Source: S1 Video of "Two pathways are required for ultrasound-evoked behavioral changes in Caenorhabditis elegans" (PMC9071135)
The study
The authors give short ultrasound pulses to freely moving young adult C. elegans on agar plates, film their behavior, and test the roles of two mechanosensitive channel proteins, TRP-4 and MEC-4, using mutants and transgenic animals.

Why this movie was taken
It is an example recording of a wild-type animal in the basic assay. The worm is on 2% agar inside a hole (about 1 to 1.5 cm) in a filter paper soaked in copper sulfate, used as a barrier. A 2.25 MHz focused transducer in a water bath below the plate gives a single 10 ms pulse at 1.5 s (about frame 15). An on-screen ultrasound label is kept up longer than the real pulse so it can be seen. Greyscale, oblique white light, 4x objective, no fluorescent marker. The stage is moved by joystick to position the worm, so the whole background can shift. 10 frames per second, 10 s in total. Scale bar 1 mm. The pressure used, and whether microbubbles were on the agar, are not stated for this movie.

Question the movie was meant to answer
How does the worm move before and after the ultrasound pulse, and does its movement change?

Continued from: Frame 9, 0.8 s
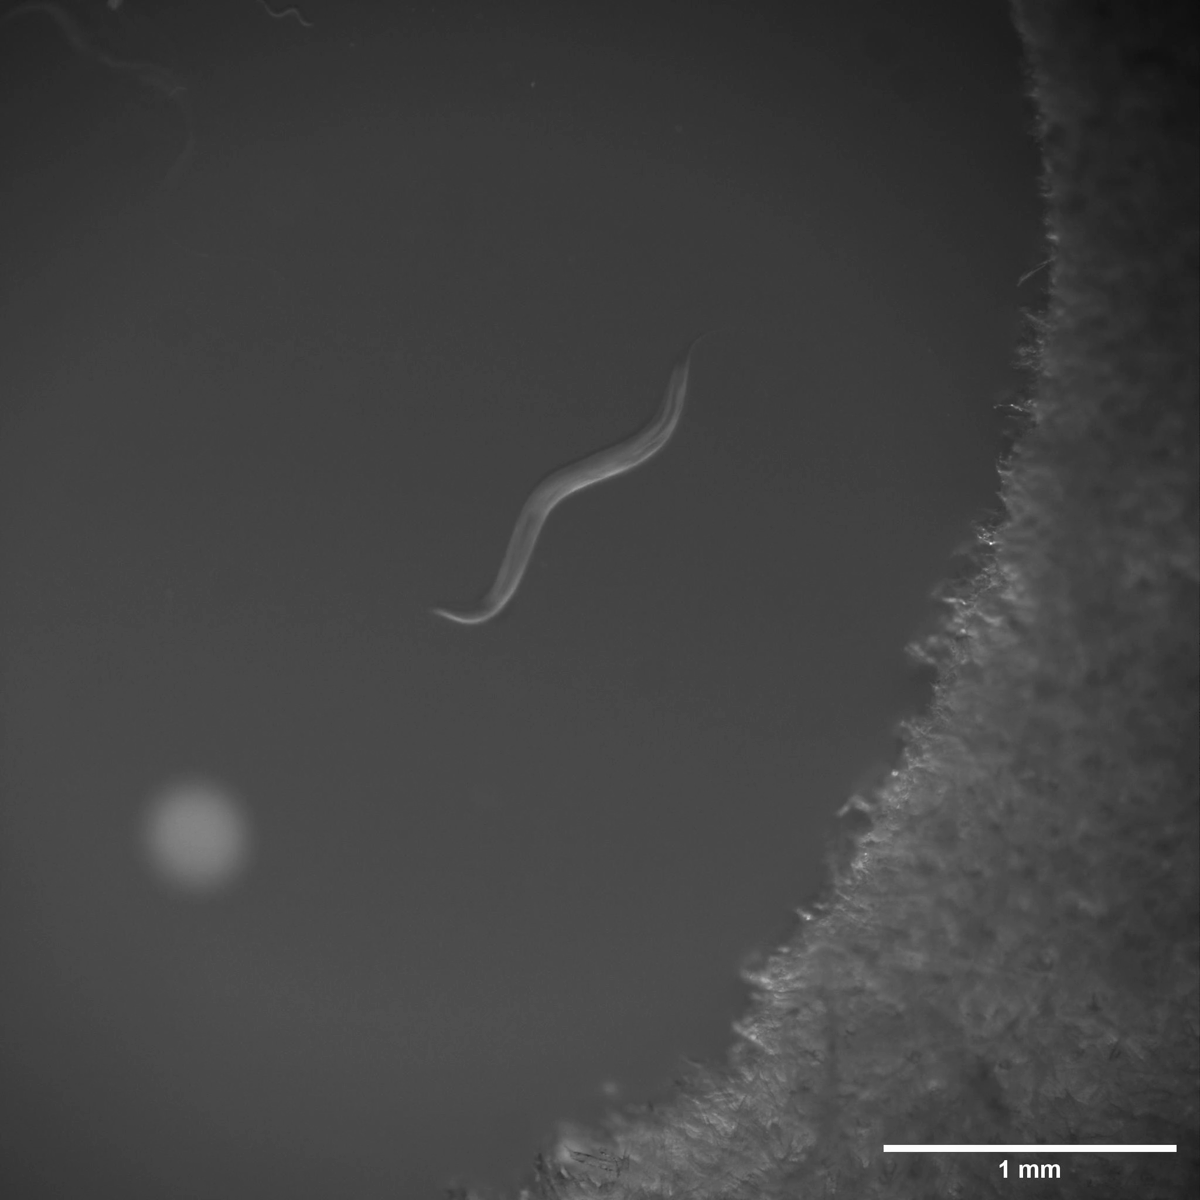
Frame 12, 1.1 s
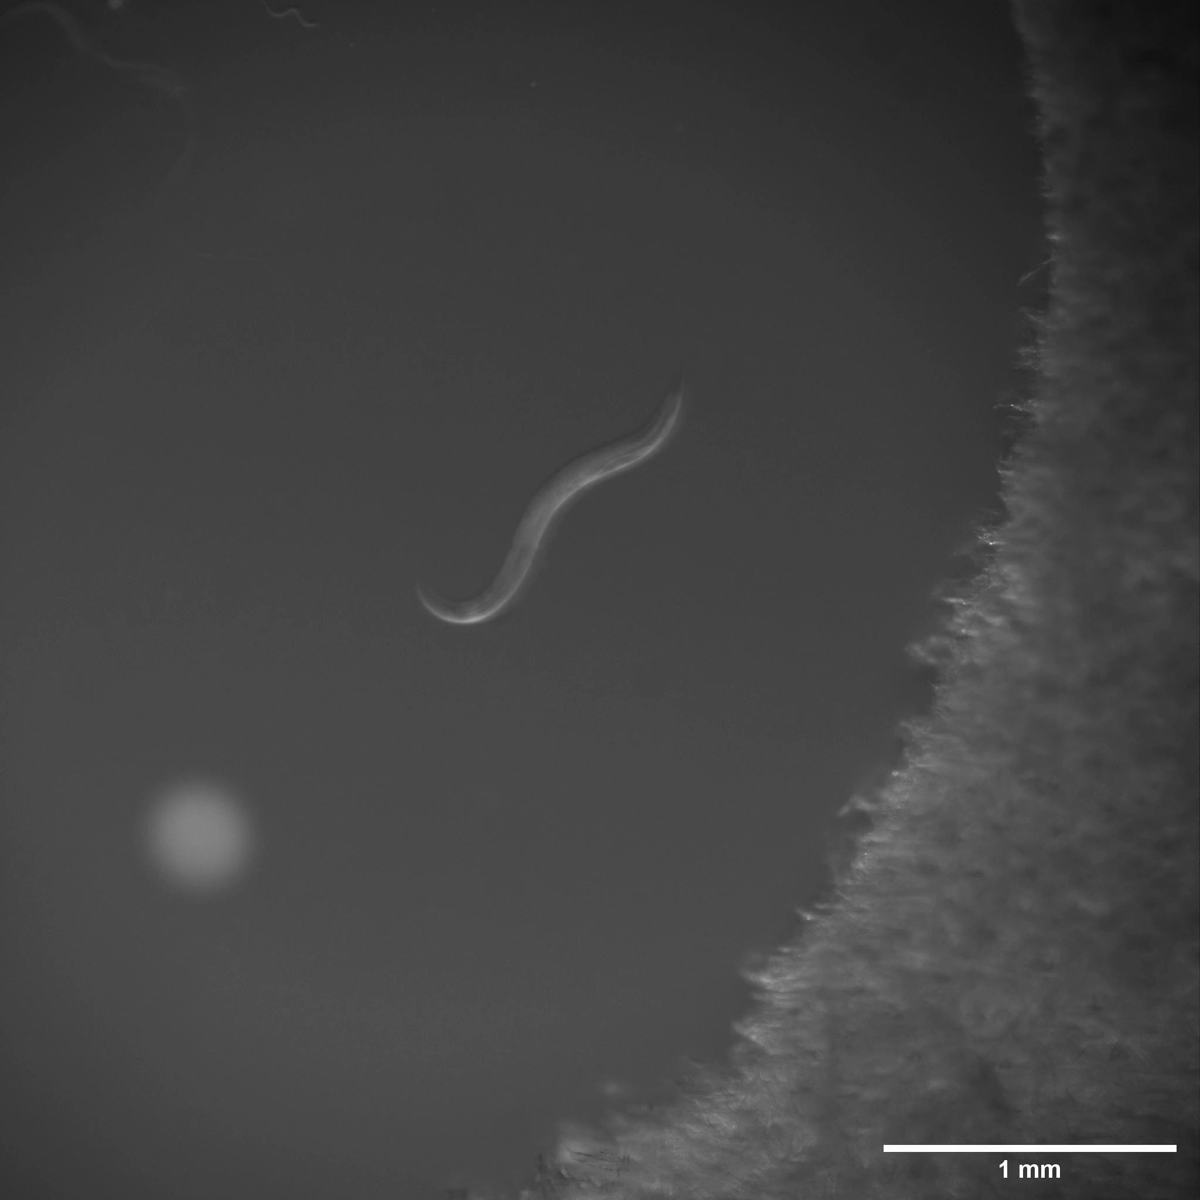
The worm keeps crawling forward, at a slightly gentler pace: the trunk and tail slide about 0.1 mm along the path the body has already taken in 0.3 s, roughly 0.3 mm/s against about 0.4 mm/s at the start. The head tip pushes outward and then curls away from the paper.

The bend behind the head stays nearly fixed on the agar, but thicker body now occupies it as the worm threads through. At the other end, the body straightens as its last bend runs out. Bends are therefore still entering at the front and leaving at the rear, as B-type motor neurons and proprioceptive coupling would produce. The tip's curl probably reflects continued contraction of head and neck muscle on the inner side. The motor program is still forward crawling 0.4 s before the pulse, and a drift of this size is probably ordinary variation in forward drive.

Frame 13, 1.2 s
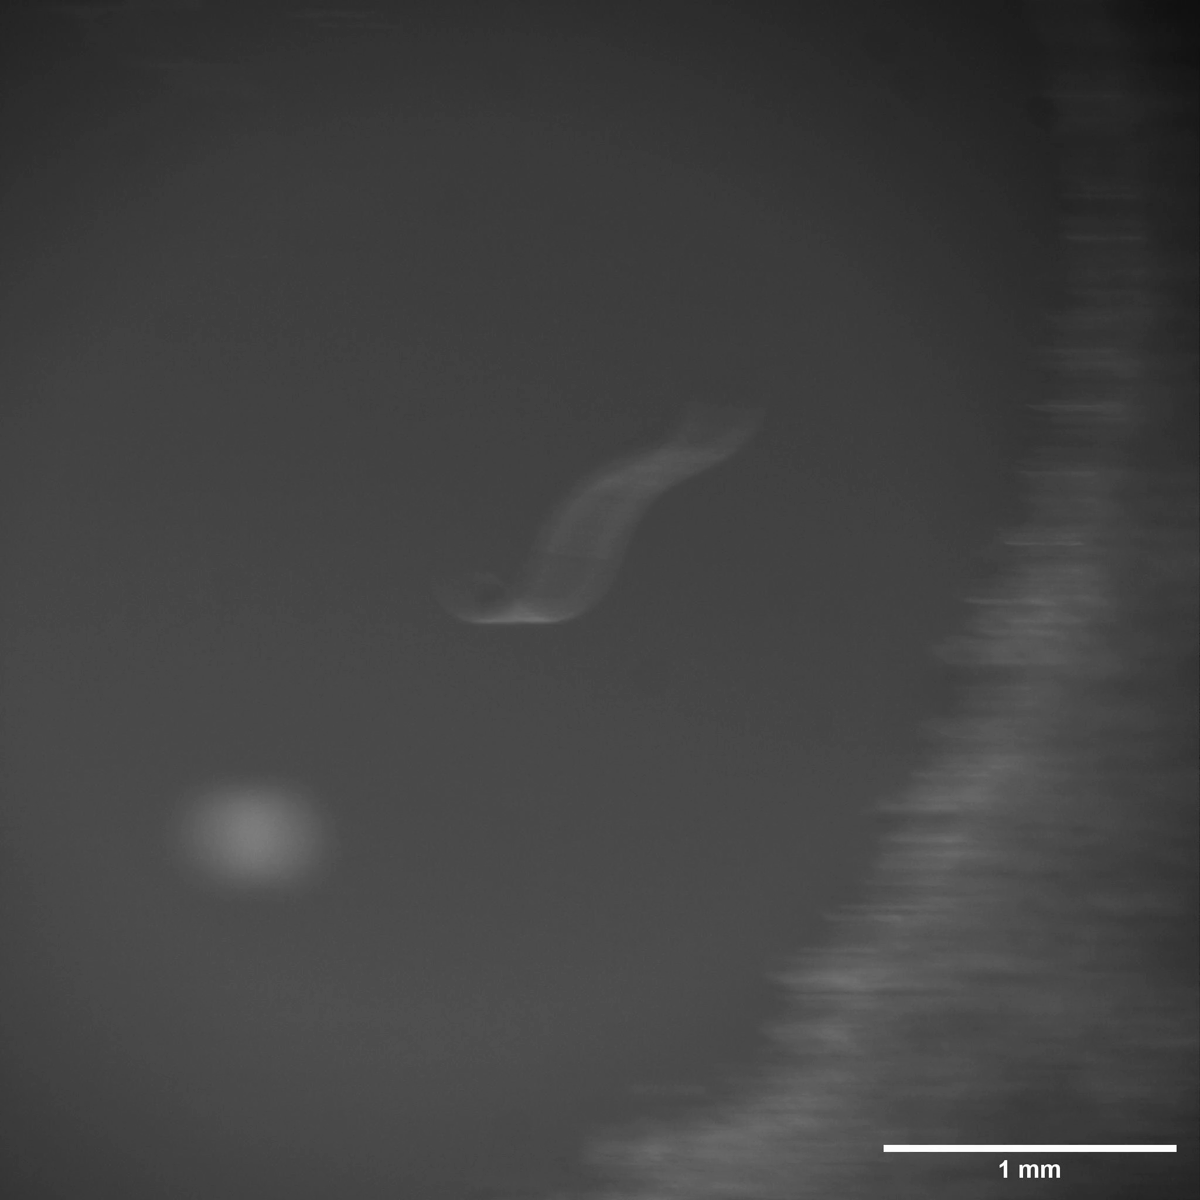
The worm probably continues crawling forward, with no sign of a changed motor program 0.3 s before the pulse. The stage moves fast during this exposure and draws the worm and paper out by about 0.3 mm along one axis, so the broad, ribbon-like body is blur, not muscle shortening or swelling.

Movement across the smear can still be read, because the paper hardly shifts in that direction. The trailing tip seems to have drawn in by roughly 0.05 mm along the body's path, compatible with the earlier pace, although the faint tip may be partly lost. The outer edge of the bend behind the leading tip stays at the same level, as expected if this bend is still anchored against the agar while the body threads through it. Faint signal inside the hook suggests that the leading tip is still curling, probably through continued contraction of inner-side head and neck muscle, but the smear could exaggerate this.

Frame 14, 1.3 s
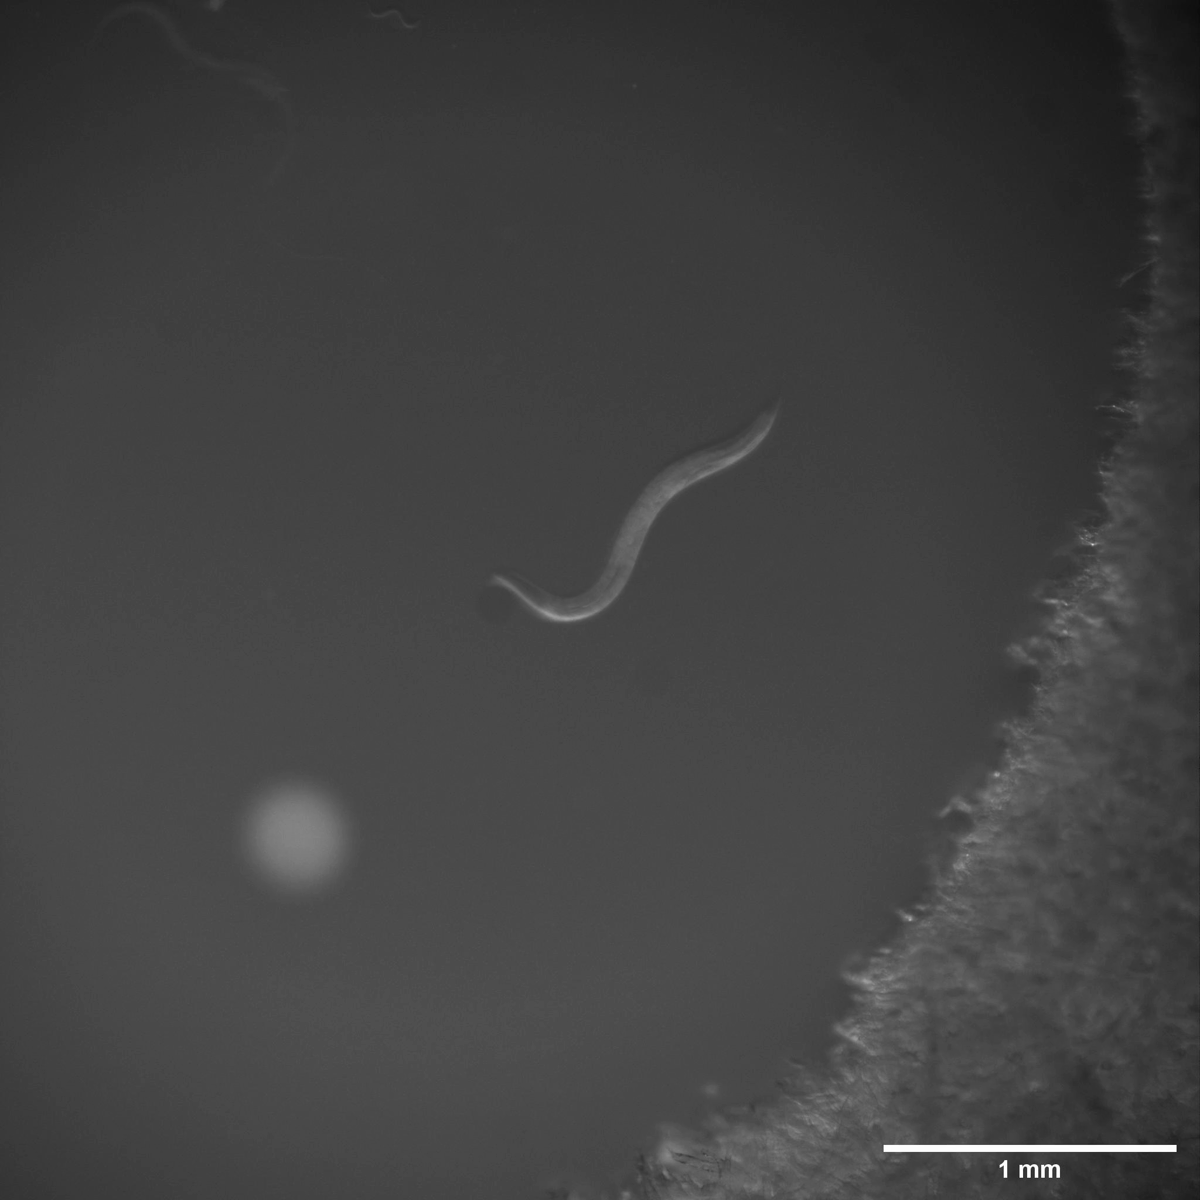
The worm is still crawling forward 0.2 s before the pulse. Once the stage shift is removed, its body has slid about 0.07 mm along its path since 1.1 s, roughly 0.3 mm/s, so the fast plate movement in between did not visibly interrupt it. The bend behind the head is still at the same level, which fits a body wave anchored against the agar. The mid-body is narrow again, confirming that its ribbon-like width at 1.2 s was smear.

The head now rises from that bend as an open arm, and its last part flattens slightly outward. The tighter curl inferred at 1.2 s is therefore not supported. Inner-side contraction in the head and neck may be giving way to the next half-wave, but one frame is weak evidence. The hair-thin tail has been drawn in along the same path, as the rearward-travelling wave requires.

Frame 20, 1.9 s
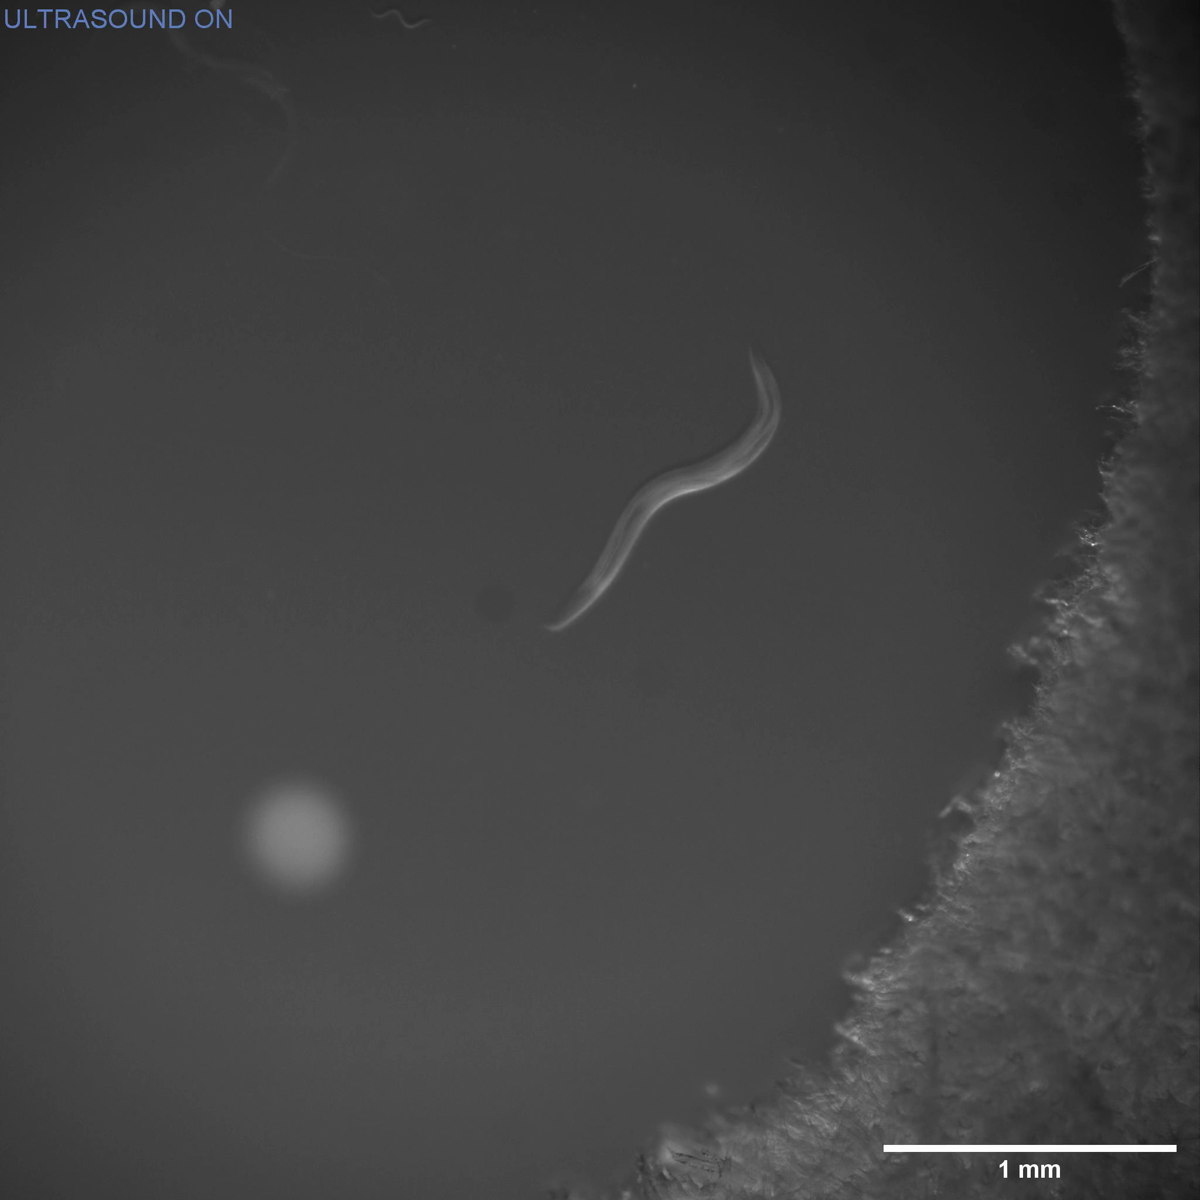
The worm has switched to a reversal. Forward sliding falls to about 0.1 mm/s between 1.3 and 1.4 s and to nothing by 1.5 s, while the head mainly swings outward. Between 1.5 and 1.6 s the body starts to move backward. The tail then pushes out and curls away from the paper, while the head withdraws along its earlier path and its bend runs out. Backward speed reaches about 0.6 mm/s at 1.6-1.8 s, faster than the worm crawled before, and by 1.9 s it has backed up about 0.2 mm with the paper still. New bends now enter at the tail and run toward the head. In other work this means AVA-led command drive to A-type motor neurons, with AVB and B-type drive suppressed.

The movement builds after the 10 ms pulse should have ended, so it is active crawling rather than passive push. A brief pause and then a reversal also opens escape responses to other stimuli [PMC5030097], and first-tap reversals likewise peak in speed soon after they start [PMC12831135]. The onset within about 0.2 s of the pulse suits a sensory response, probably through mechanosensory neurons, but this animal cannot separate TRP-4 from MEC-4. The label first appears at 1.4 s, just as the worm halts, so at this frame rate the order of halt and pulse cannot be resolved, and a spontaneous reversal remains possible.

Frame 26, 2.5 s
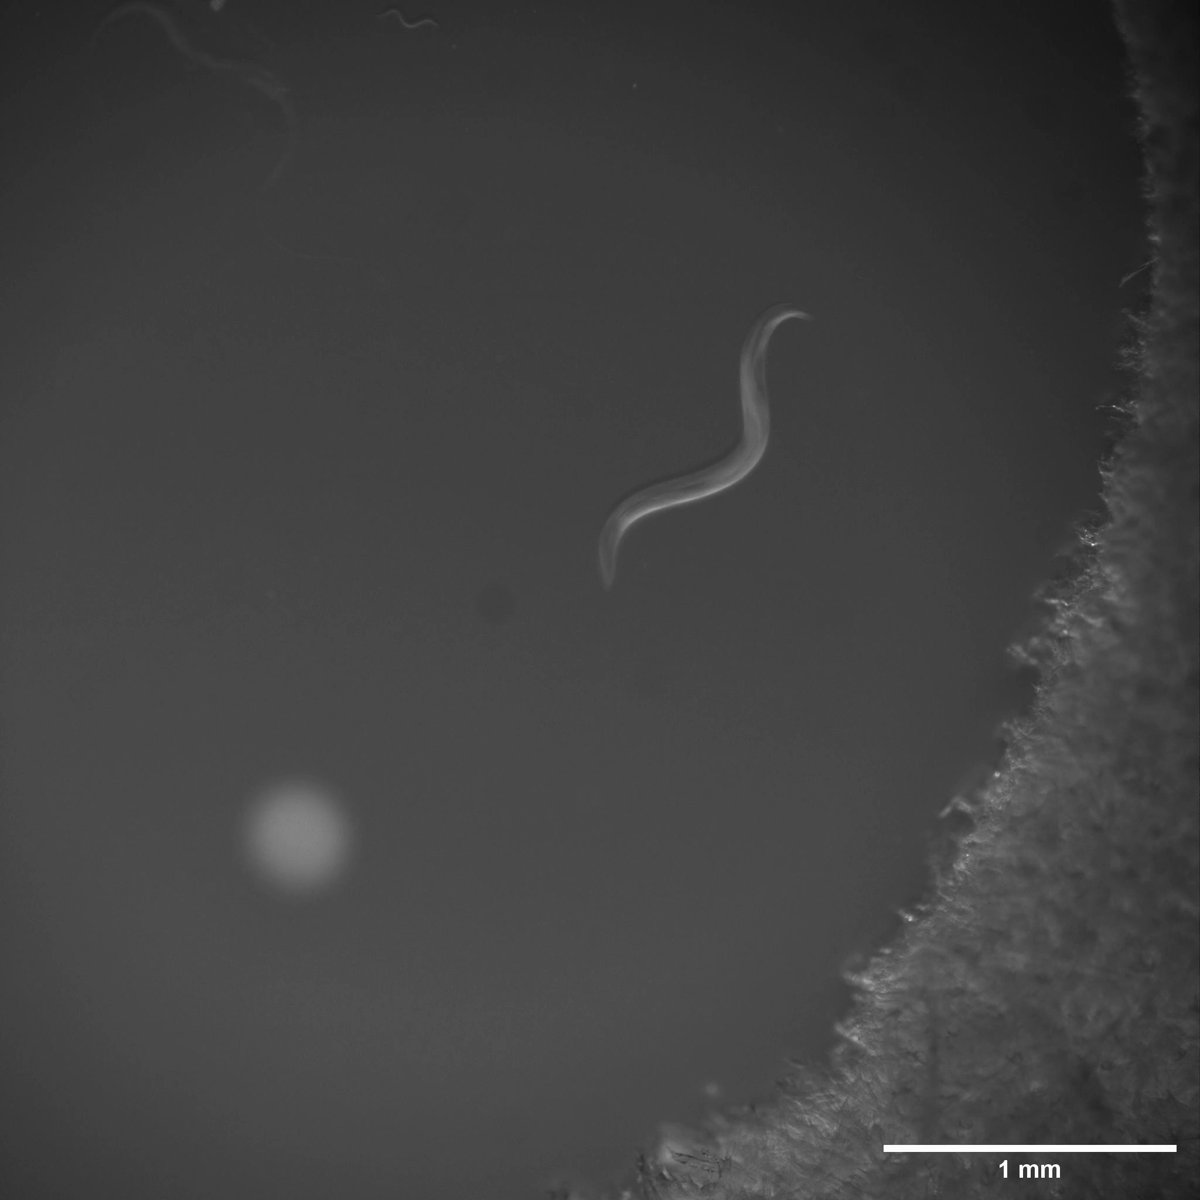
The worm is still reversing at 2.5 s, about 1 s after the pulse, so its motor program has changed for far longer than the 10 ms stimulus. The tail first unbends, then from about 2.2 s hooks toward the paper, starting the opposite half-wave, while the head draws in steadily. Each end moves about 0.23 mm in 0.6 s with the paper still. The reversal has therefore settled from its opening burst of about 0.6 mm/s to a steady pace just under 0.4 mm/s.

The two trunk bends shift headward along the body, and the one nearer the head deepens as it arrives there, as expected from A-type motor neurons driving a tail-to-head wave. On the agar the trunk's path moves sideways by only about 0.05 mm, so there is little slip. Persistent AVA activity probably sustains the reversal after brief sensory input.

The withdrawing head looks broad and rounded, whereas the leading tail tip is finely drawn out. Backing toward the copper-soaked paper also argues against copper avoidance as the cause, though a spontaneous reversal remains possible.

